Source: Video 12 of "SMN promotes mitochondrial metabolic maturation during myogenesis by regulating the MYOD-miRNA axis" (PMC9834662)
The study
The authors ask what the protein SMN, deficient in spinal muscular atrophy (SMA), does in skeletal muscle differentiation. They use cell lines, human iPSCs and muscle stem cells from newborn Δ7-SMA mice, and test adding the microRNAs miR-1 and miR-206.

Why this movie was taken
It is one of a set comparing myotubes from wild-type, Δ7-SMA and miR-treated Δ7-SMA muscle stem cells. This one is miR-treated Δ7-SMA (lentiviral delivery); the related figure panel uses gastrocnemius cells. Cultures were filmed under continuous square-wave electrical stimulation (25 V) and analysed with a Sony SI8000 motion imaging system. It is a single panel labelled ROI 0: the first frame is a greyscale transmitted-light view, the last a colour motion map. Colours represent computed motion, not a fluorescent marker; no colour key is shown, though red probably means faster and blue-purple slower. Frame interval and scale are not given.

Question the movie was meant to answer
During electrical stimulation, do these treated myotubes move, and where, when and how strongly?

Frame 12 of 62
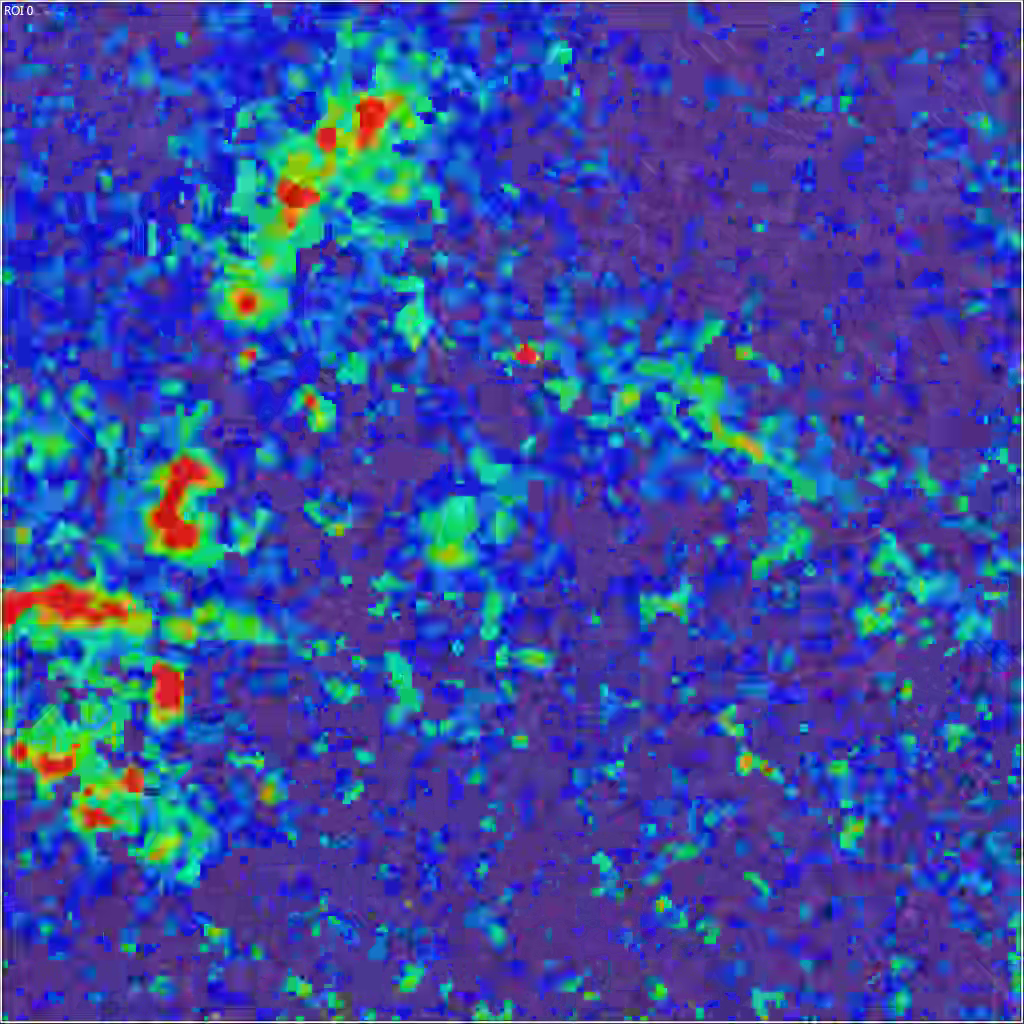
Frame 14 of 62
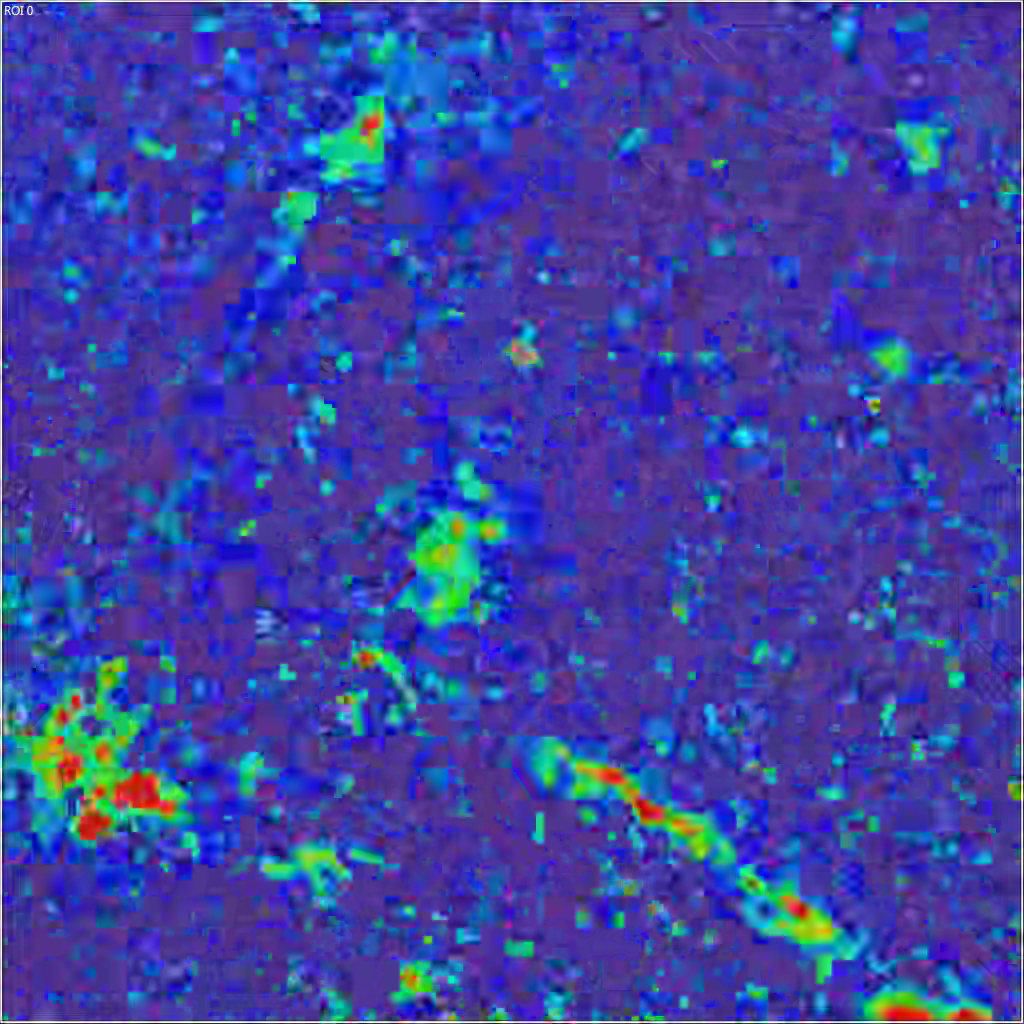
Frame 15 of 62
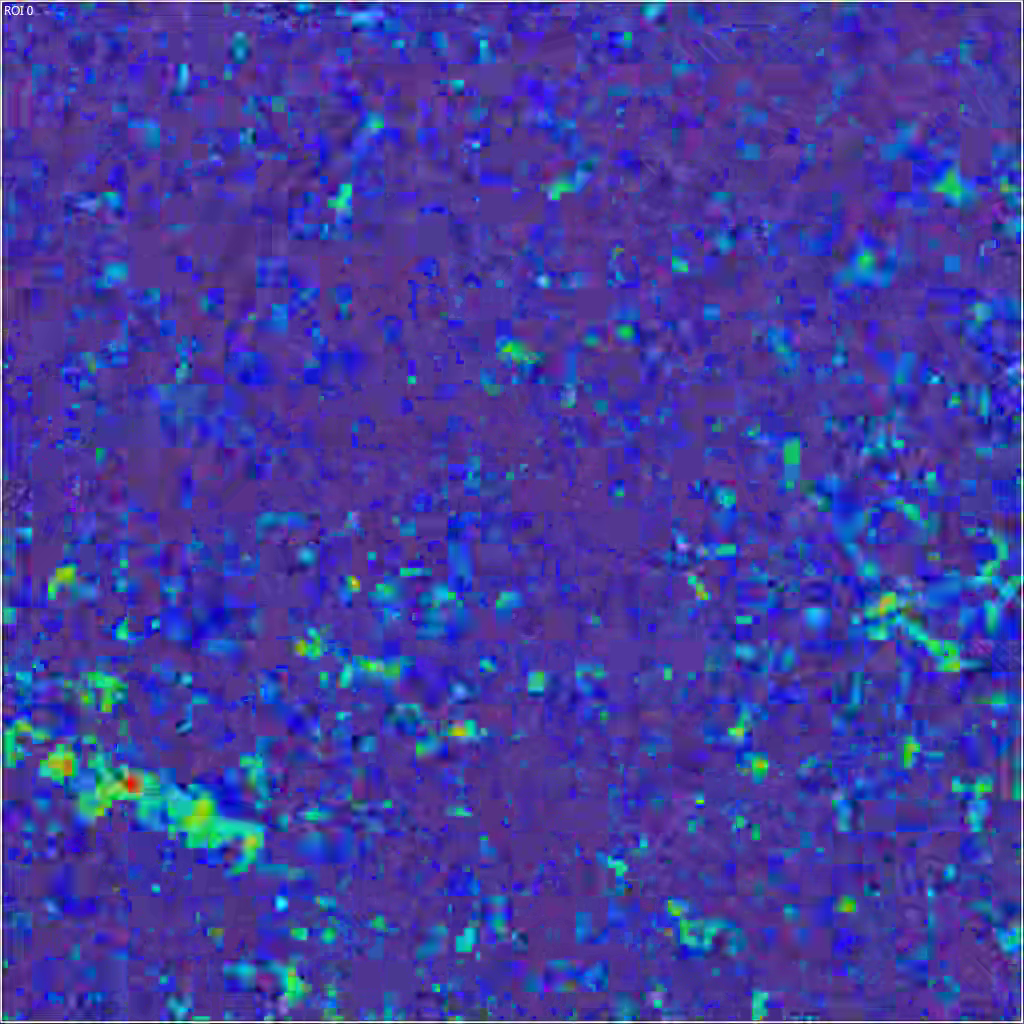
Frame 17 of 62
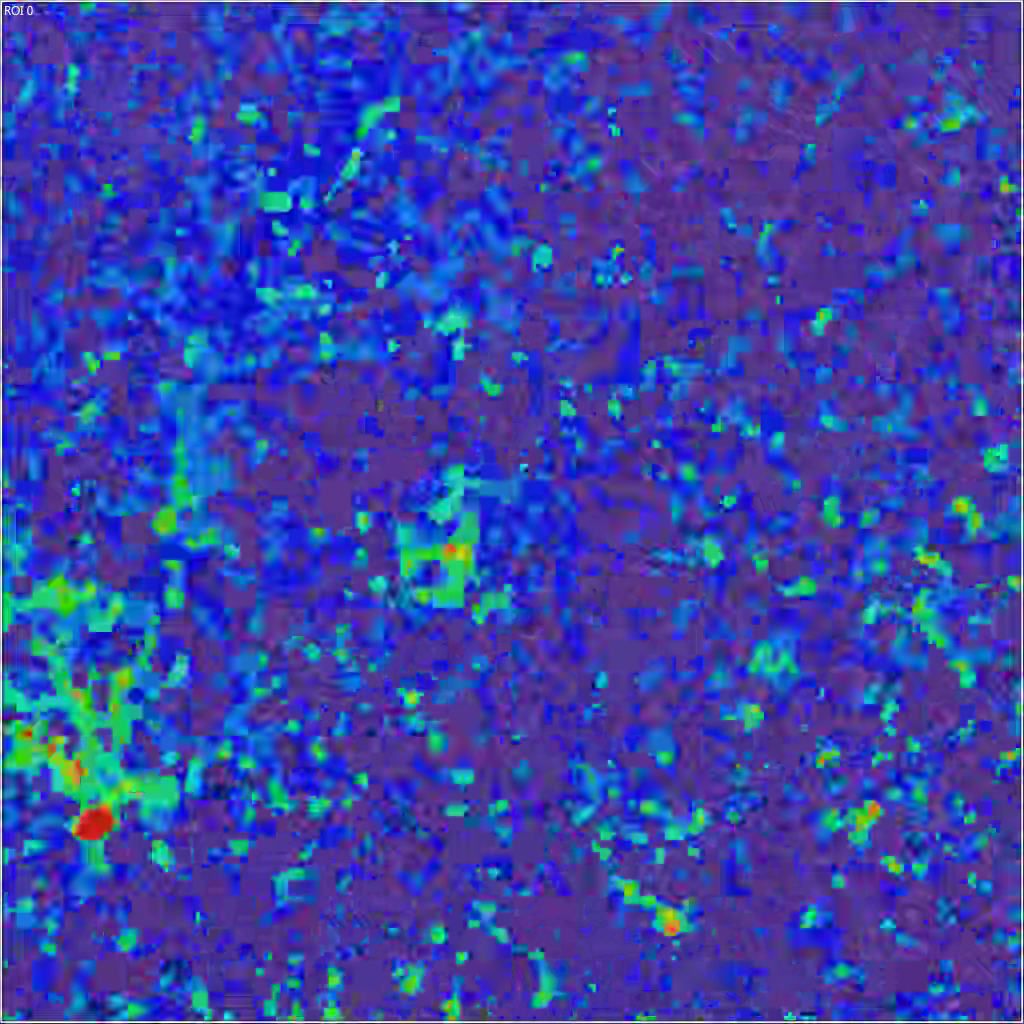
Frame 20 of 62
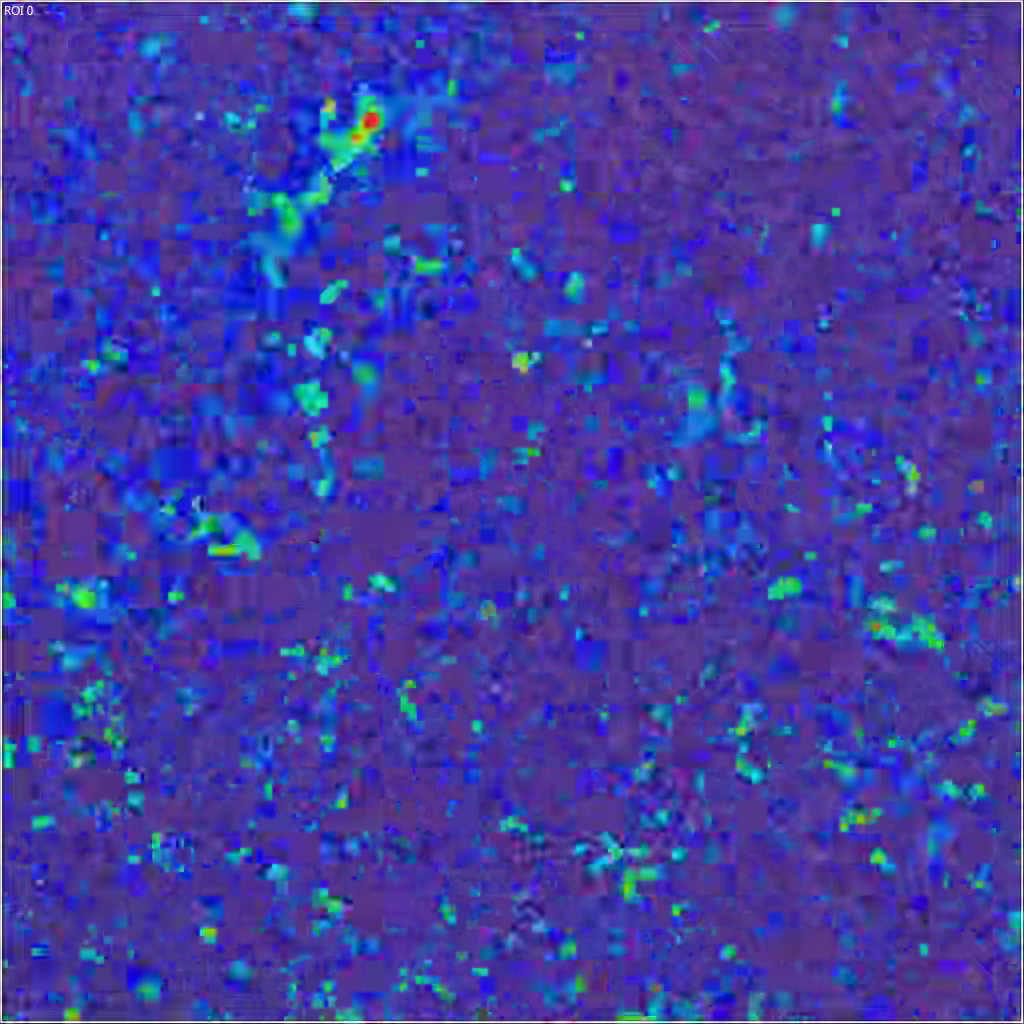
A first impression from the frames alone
Twitches repeat on a half-integer beat of about 16.5 frames, so alternate cycles sample different phases of the same contraction. Seen: the maps match best 33 frames apart, not one beat apart. Frame 12 resembles 45, 13 resembles 46, 14 resembles 47 and 15 resembles 48. Frame 29 resembles 62 down to small spots beside the cable. The notes give burst intervals of 17, 16 and 17 frames. Inference: a steady period near 16.5 frames would make shortening fall within one frame step in one cycle and across two in the next. This would account for the alternating apparent speed and at least part of the varying lag of the lower-right diagonal. Such tight repetition favours an external pacer over spontaneous firing, though it does not prove one. If so, interleaving odd and even cycles would give a time course at half-frame resolution. Peak speed read from this exported video would be biased by sampling phase, so any genotype comparison based on such frames could be misled. The raw recording may be faster.

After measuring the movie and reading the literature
Alternating twitch speed is probably a frame-sampling effect
The muscle fibres twitch on a steady beat of about 16.5 exported frames, so the video probably catches alternate twitches at different moments, making every second twitch look faster although the fibres shorten by about the same distance.

Two things come first. The tests that would decide this, the original high-speed recording and the stimulator log, are not available. And a check made for this report weakened one argument: aligning the one complete even relaxation to the odd ones gives a shift of 16.2 frames, between simulated truths of 16 and 16.5, though clearly not 17.

What is seen is solid. The myotubes twitch together in four bursts at frames 12, 29, 45 and 62. Maps match best 33 frames apart, by a small margin over 16 or 17 but well beyond a shuffled null. Frames 29 and 62 correlate at 0.88; 12-45, 13-46 and 14-47 at 0.66-0.77. Two beats therefore take 33 frames, a mean of 16.5.

Do the fibres really contract differently on alternate beats? In the transmitted-light movie of the same field, V11, they shorten about equally: the ratio of one beat to the next has a median of 0.97, and 30 of 37 moving patches agree within 30%, 20 within 15%. The thick cable moves 2.05 and 2.06 px, and interleaving its beats by half a frame gives one nearly smooth rise and fall.

An untreated culture, V10, is the best independent case. Its map is about 3.5 times stronger at frame 38 than at 21 or 54, yet in the matched transmitted-light movie that beat is only 1.09 times larger (median of 13 usable patches of 55). Such a gap is what sparse sampling of a very brief movement would give. Equal distance does not prove equal speed, however.

Across the four other motion maps opened, lag 33 ranks first in three and passes the null in two, V10 and wild-type V8. V6 is weak and V4 fails. Clear alternation is seen in V10 only. A shared clock suggests the stimulator; this is inferred.

Alternating pulse polarity remains a real rival, because it would also repeat every 33 frames and could explain the middle, lower-left and diagonal fibres moving again at frames 14 and 47 but not clearly at 30-31. Compression and a probable lost frame add noise to V11.

The paper does not discuss the effect in the passages read. Fig S7G prints single heat maps of this field, which should not be used to compare speed. The untreated trace in Fig S7H shows peaks of similar height, so there is no sign that the quantified maxima are biased. This instrument has been run at 150 Hz elsewhere. The finding is most likely an ordinary sampling effect, not biology of SMN or the microRNAs.

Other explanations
1. Real two-beat difference in speed or latency, for example pulse polarity reversed each time, or muscle alternans (0.12). For: would repeat every 33 frames, does not need equal displacement to fail, could give slightly uneven spacing such as 16.2/16.8, and fits the extra bump at 14/47. Against: displacement is near equal in 30 of 37 V11 patches and all 13 usable V9 patches (within 30%); a mean period of 16.5 forces different sampling phases unless beats are spaced in whole frames. Not excluded: polarity is not stated in the passages found. Middle patch half-width is 2.6 frames in beat 3, 4.2 in beat 2, but 4.0 in beat 1, so not a consistent odd/even difference.
2. Export or codec artefact (dropped, duplicated or smeared frames) as the main cause (0.07). For: V11 has near-identical pairs 2-3 and 41-42, apparently loses a frame before its last beat (onset interval about 15) and is smeared in beat 1. Against: the 33-frame return appears in separate recordings.
3. Spontaneous firing as the main beat (0.01). Against: shared comb in several cultures under stated stimulation. Off-beat events in V8 and V10 (frame 14) may be spontaneous.

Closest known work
Nearest opened: PMC7511828 (passages): paced iPSC cardiomyocyte sheets on the same SI8000 system at 150 Hz. Same instrument and motion vectors; different tissue, and no half-frame sampling effect in the passages read. PMC8534131 (passages): myotubes stimulated at 1 Hz, filmed at 15 frames/s, scored by displacement. PMC9031802 (passages): cardiomyocyte velocity at 50 fps. PMC7720908 (not opened; abstract): temporal aliasing in imaging dynamic samples is a known problem. Left as new: only that this paper's exported movies show it; the principle is textbook.

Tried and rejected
Whole-field relaxation fold as a period test: best 16.55, but simulations show it cannot tell steady 16.5 from true 17/16 spacing, nor a 30% amplitude alternation clearly; withdrawn as proof. V11 total-variation period test: flat from 16.1 to 17.0. First V9 estimate from 9 patches was replaced by a grid of 55, of which 13 were usable; V9's first beat was too irregular to use. Frame-by-frame alignment of V12 to V11: lags -1 and 0 nearly equal (0.60, 0.56), so instantaneous versus averaged maps not settled. Edge crispness for blended frames: inconclusive. Summed contraction speed in V12: limited by colour saturation. Real time: about 15 frames/s would make the beat 1.1 s, but figure labels do not settle it.

